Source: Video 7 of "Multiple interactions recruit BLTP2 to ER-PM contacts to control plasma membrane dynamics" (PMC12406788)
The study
The authors express fluorescently tagged BLTP2, a bridge-like lipid transfer protein anchored in the endoplasmic reticulum (ER), in cultured mammalian cells and film where it sits relative to other membranes.

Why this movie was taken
It is part of the live imaging of macropinosomes (large vacuoles taken in from the cell surface) in COS-7 cells. Four panels show the same field: top left, merge; top right, anti-MHC-I-647 (magenta), a fluorescent antibody added to the medium that broadly labels the plasma membrane and macropinosomes; bottom left, BLTP2^Halo (green), BLTP2 with an internal Halo tag; bottom right, GFP-PHplcδ1 (blue), a probe for PI(4,5)P2, a lipid characteristic of the plasma membrane. Live spinning-disk confocal imaging; the stated interval is 9 s, and the printed clock runs from 0.0 to 19.7 min. Scale bar 2 µm.

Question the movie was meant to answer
Do the PI(4,5)P2 and BLTP2 signals at a macropinosome change over time, and if so, how do they relate to each other and to what happens to the macropinosome?

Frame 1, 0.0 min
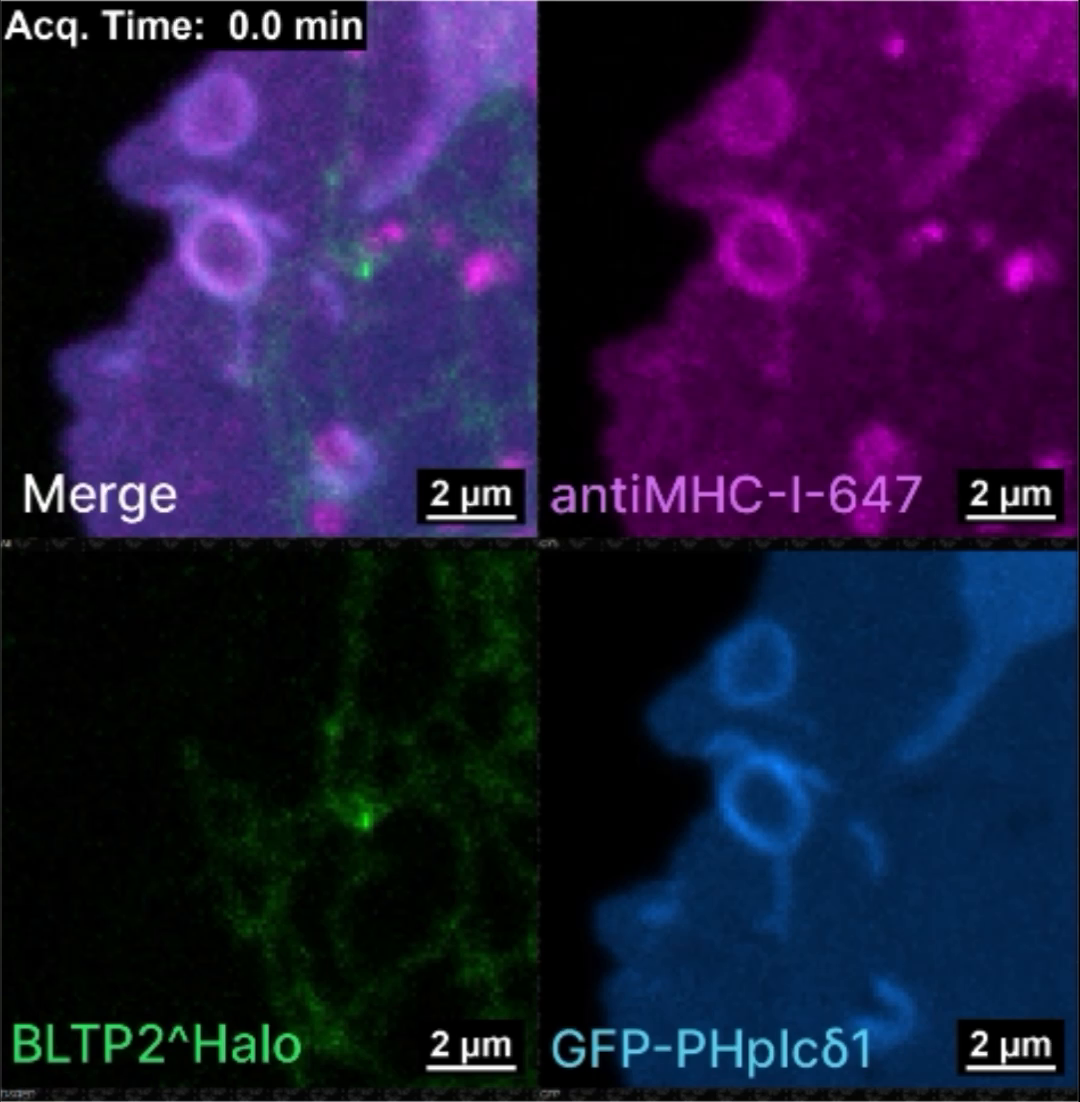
A COS-7 cell is folding its surface membrane into macropinosomes at its thin margin, and the ER that carries BLTP2 lies mostly behind them. Macropinosomes form when actin-driven ruffles close over medium, so their membrane starts out as plasma membrane, rich in PI(4,5)P2. In macropinosomes generally, this lipid is lost around or after sealing, as phosphatases and lipases act and the vacuole takes on endosomal identity. BLTP2, anchored in the ER, belongs to a family of rod-like proteins whose hydrophobic groove is thought to let lipids flow between closely apposed membranes. The experiment asks whether its recruitment follows the vacuole's PI(4,5)P2.

Two rings about 2 µm across sit at the edge, positive for both anti-MHC-I and PHplcδ1, so they still have plasma-membrane character. They are probably newly formed, though one plane cannot show whether they have sealed. Curved PHplcδ1-positive folds nearby are probably ruffles. Deeper, small MHC-I-bright bodies with little PHplcδ1 are probably older endosomes that have already lost PI(4,5)P2.

BLTP2 traces an ER network with one bright focus inward of the rings, perhaps a contact site. Faint strands approach the lower ring, but neither ring shows clear BLTP2 accumulation, so PI(4,5)P2 alone has not visibly recruited it here.

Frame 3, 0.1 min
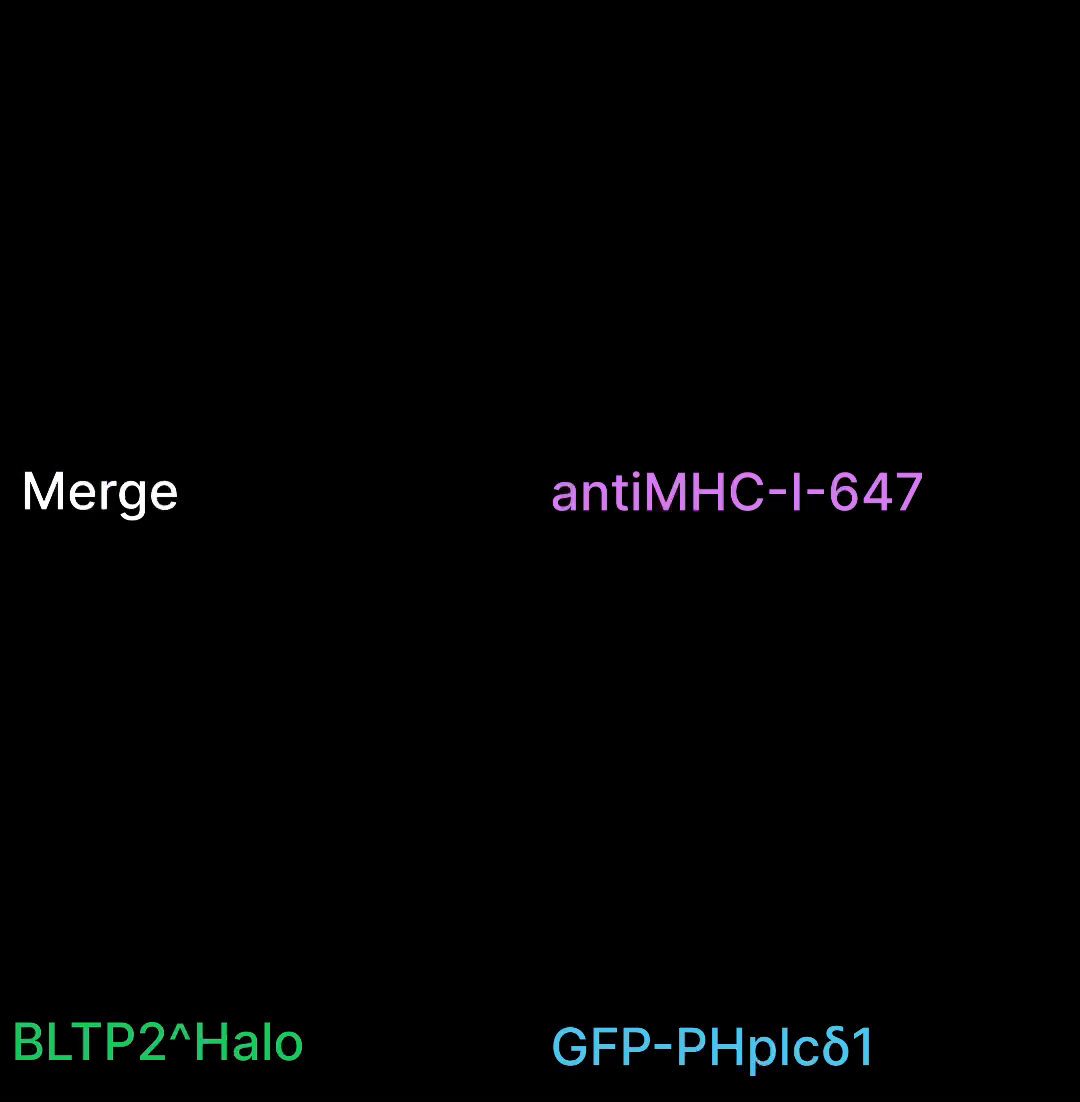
This frame says nothing about the cell: the MHC-I, BLTP2 and PHplcδ1 signals vanish together, along with the printed clock and scale bars, leaving only the panel labels. That is a blank frame in the video, so it should not be read as PI(4,5)P2 loss, BLTP2 release or macropinosome collapse. Real PI(4,5)P2 loss would take PHplcδ1 off a ring and leave it in the cytosol and on the remaining plasma membrane, with anti-MHC-I still marking the vacuole.

The last evidence is therefore still the starting state, with two PI(4,5)P2-positive rings at the margin and no clear BLTP2 on either. Whether either ring keeps its PI(4,5)P2, gains BLTP2, or fuses back with the surface remains open until the cell is visible again.

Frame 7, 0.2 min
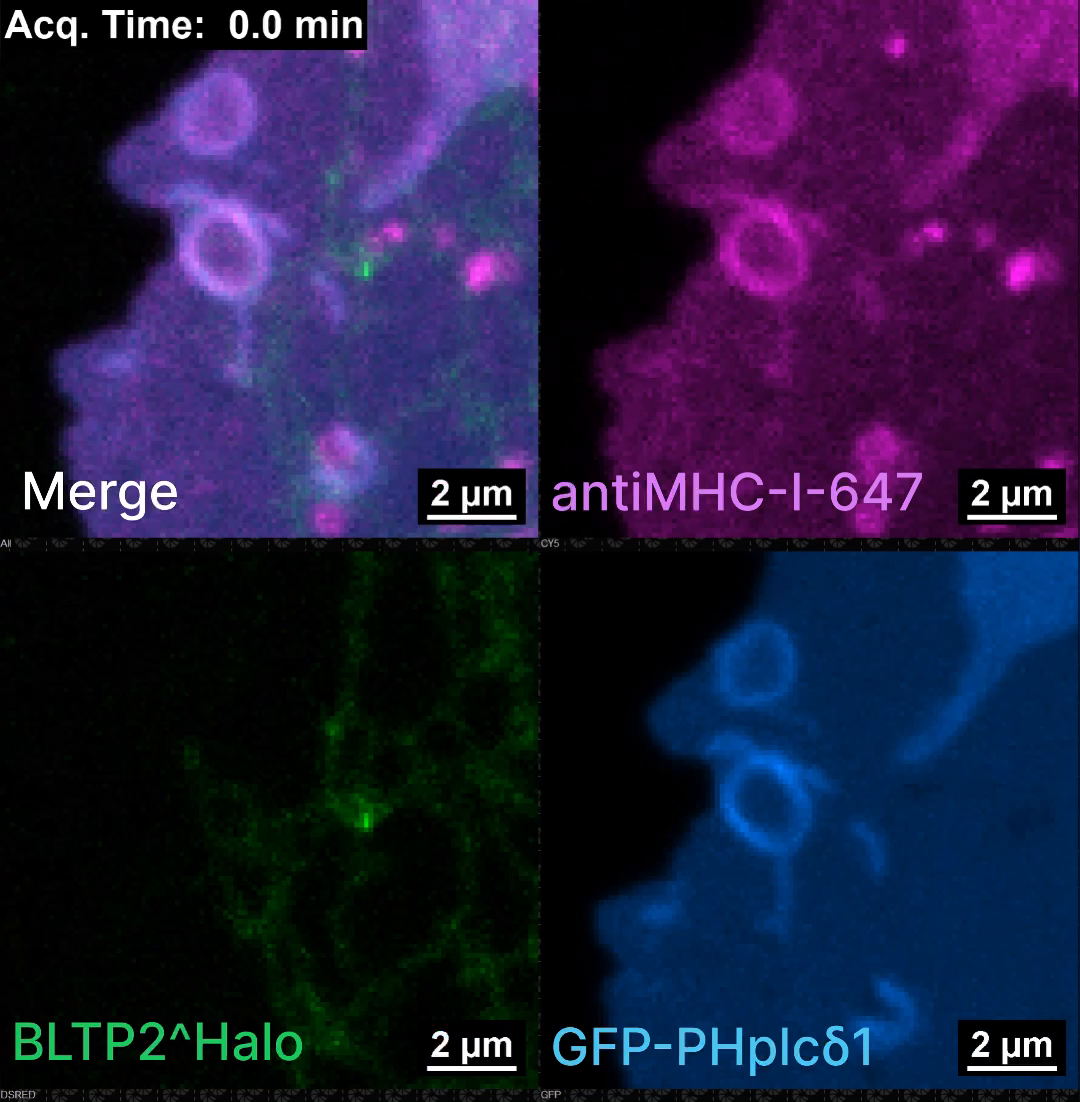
The cell is still at its starting point: the printed clock again reads 0.0 min, so no biological time has passed, and both macropinosome-like rings keep PHplcδ1 and anti-MHC-I without a clear BLTP2 coat. The rings' reappearance after the blank is therefore not PI(4,5)P2 returning.

The lower ring carries more of both markers than the upper. Because MHC-I is also higher, the stronger PHplcδ1 may partly reflect more membrane in the optical section, such as the adjoining folds, rather than a higher PI(4,5)P2 density. A thin process positive for PHplcδ1 and weakly for MHC-I runs from the lower ring toward the BLTP2-bearing ER; it could be a tubule or a surface fold seen edge-on.

One refinement to the first note: a deeper MHC-I body lies beside a curved PHplcδ1-positive membrane, so not every inner structure is clearly separate from PI(4,5)P2, though the two could simply overlap in projection.

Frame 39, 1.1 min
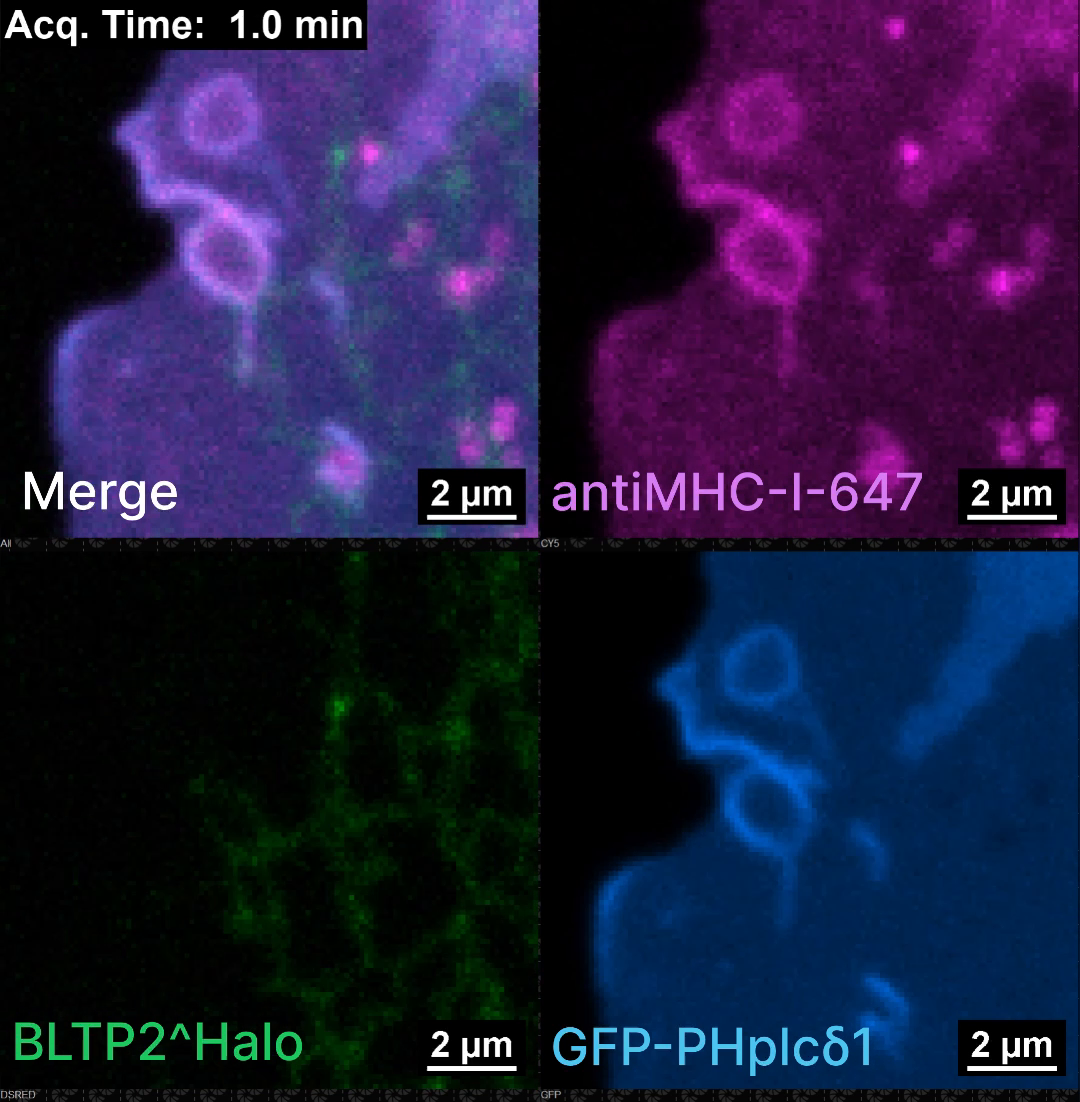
The cell keeps remodelling its margin while both macropinosome-like vacuoles hold their plasma-membrane identity: after 1.0 min on the printed clock, both rings keep PHplcδ1 at little-changed size and still lack a BLTP2 coat. PI(4,5)P2 loss has therefore not visibly begun, and either the vacuoles are not yet sealed or conversion is slower than a minute.

The lobe beside the upper ring draws into a thick ridge running onto the lower ring, while the margin below smooths and gains a PHplcδ1-rich rim. MHC-I rises along the ridge too, so it is probably ruffling membrane stacked by actin rather than new PI(4,5)P2. The process on the lower ring stays attached and shows MHC-I more clearly, which favours a real membrane connection.

Inner MHC-I bodies shift by microns between time points, probably as endosomes carried on microtubules. The first BLTP2 focus is gone within about 0.2 min, so a stable contact there looks unlikely. A second focus on the ER brightens in the same step and persists through 1.0 min, drifting slowly, so BLTP2 can also stay concentrated at one ER site for most of a minute.

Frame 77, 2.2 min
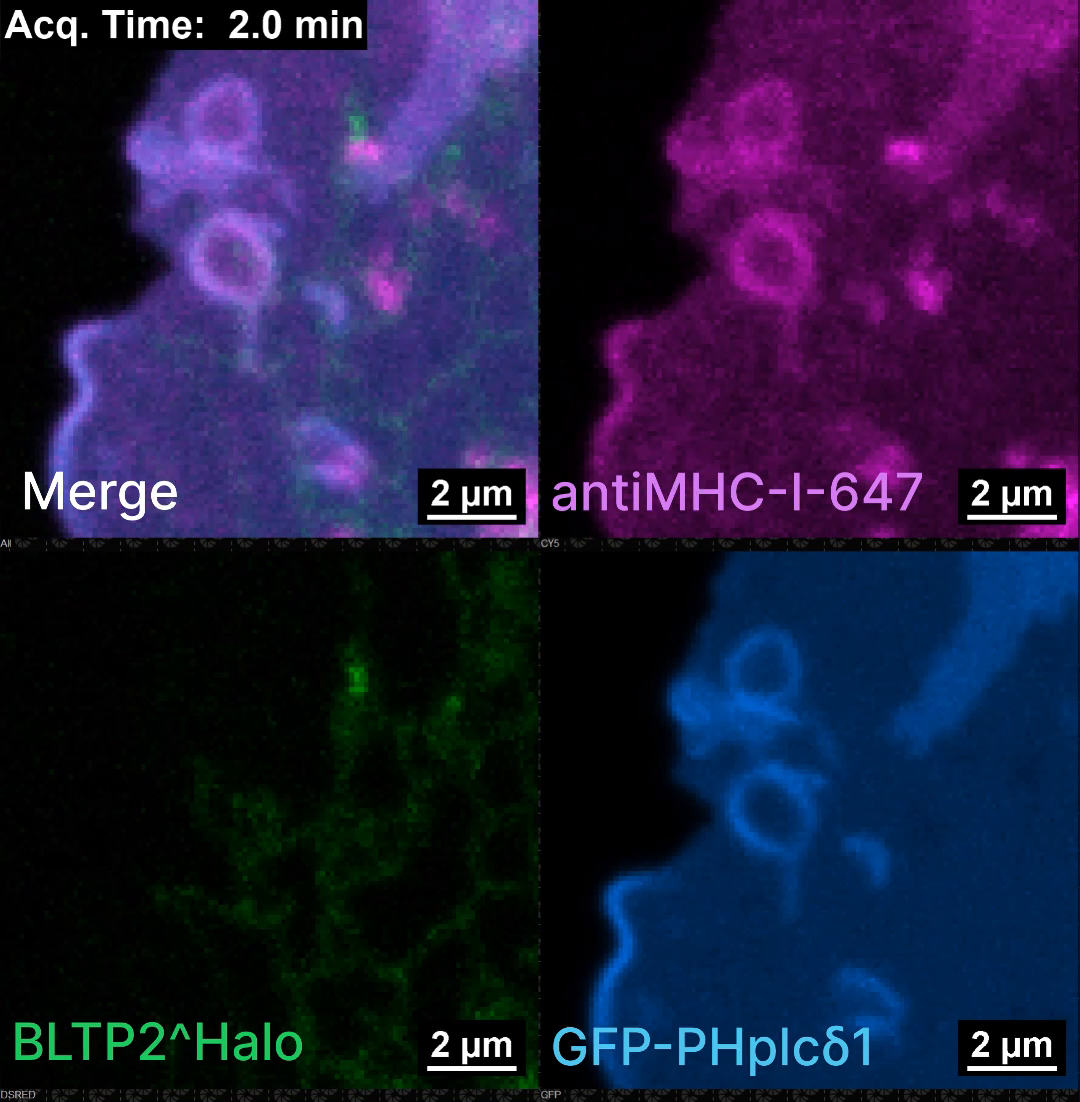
The ruffle at the margin is reorganising around two macropinosome-like vacuoles that have not begun clear conversion: both still carry PHplcδ1 and anti-MHC-I at 2.0 min, with no BLTP2 coat. By about 1.4 min the ridge draped over the lower vacuole has gathered into a lobe next to the upper one. This leaves the lower vacuole rounder and its rim more even, with both markers lower where the ridge lay. That supports the earlier suspicion that folded membrane inflated its PI(4,5)P2 signal, so most of the drop should not be read as lipid loss. On the side away from the ridge PHplcδ1 slips only slightly, from about 2.2 to 1.8–2.0 times the cytosolic level. Its process persists. The margin below buckles into a PHplcδ1-rich, wavy edge, probably a new actin-driven ruffle.

The second BLTP2 focus on the ER persists for this minute, drifting about a micron and lying within about 0.6 µm of a mobile MHC-I body in most time points. A lasting ER–endosome contact is possible, but the two signals lie mostly side by side, so proximity could be chance.

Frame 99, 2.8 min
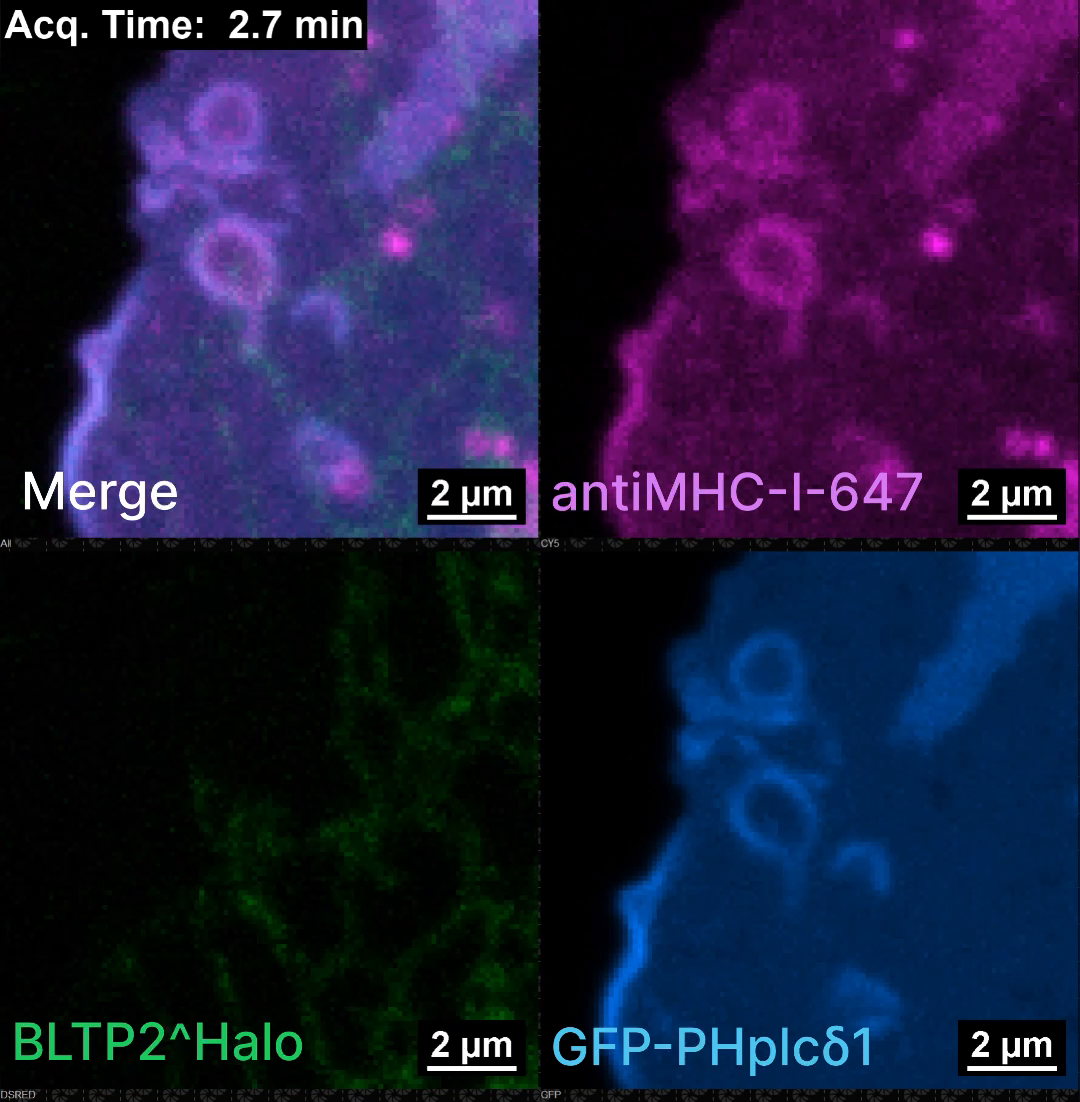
The lower vacuole is probably starting to lose PI(4,5)P2. On the side away from the ruffle, its PHplcδ1 falls from about 2.0 to 1.7 times the cytosolic level between 1.9 and 2.6 min (printed clock), while anti-MHC-I changes little and the upper vacuole's ring does not dim. The fall is modest and specific to one vacuole, so bleaching is unlikely, though a small focus change is possible. PHplcδ1 also weakens on its process while MHC-I holds. A BLTP2-bearing ER strand meets the tip of that process at 2.5–2.7 min, as BLTP2 spots have done intermittently since about 1 min. This is a local meeting, not a coat, and overlap in projection remains possible.

Around the vacuoles the ruffle keeps remodelling: the lobe splits into two folds with a cleft between them, and the shoulder of the margin below flattens and draws back, probably through actin turnover.

At 2.2 min the BLTP2 focus has gone from its place and a similar spot appears about 2 µm away, again next to an MHC-I body, then is lost. It may be the same ER–endosome contact carried along, but one 9 s step cannot prove that.

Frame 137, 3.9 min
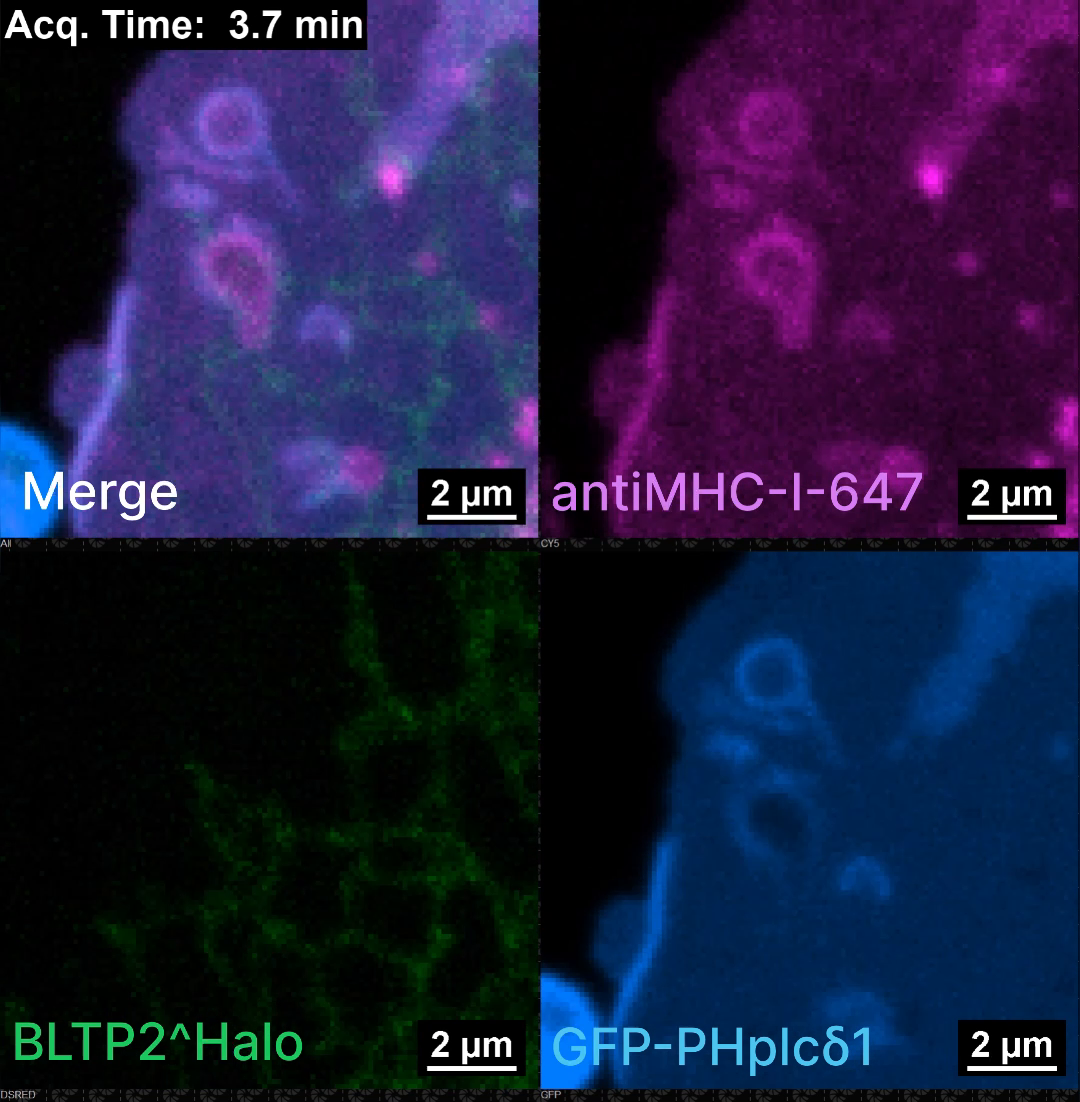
The lower vacuole is now clearly losing its PI(4,5)P2: between 2.7 and 3.7 min PHplcδ1 falls from about 1.7 to 1.2 times the cytosolic level, leaving a faint, blurred rim, while anti-MHC-I keeps outlining it. The upper vacuole keeps a crisp PHplcδ1 ring, so bleaching is unlikely, though some focal drift could contribute to the blur. The process loses the probe first, almost completely by about 3.3 min, and widens into an MHC-I-rich tail as the vacuole becomes teardrop-shaped. This supports the suspected early local loss there. Probably the lower vacuole has sealed and phosphatases and lipases are consuming a PI(4,5)P2 pool no longer replenished from the surface, while the upper one is younger or still open.

BLTP2-bearing ER strands lie near the vacuole's flanks and tail, but BLTP2 around it does not rise. PI(4,5)P2 loss is therefore proceeding without obvious BLTP2 recruitment.

The margin below pushes out a rounded bulge from about 3.1 min, leaving a PHplcδ1-rich line at its base. It may be a small lamella or a bleb.

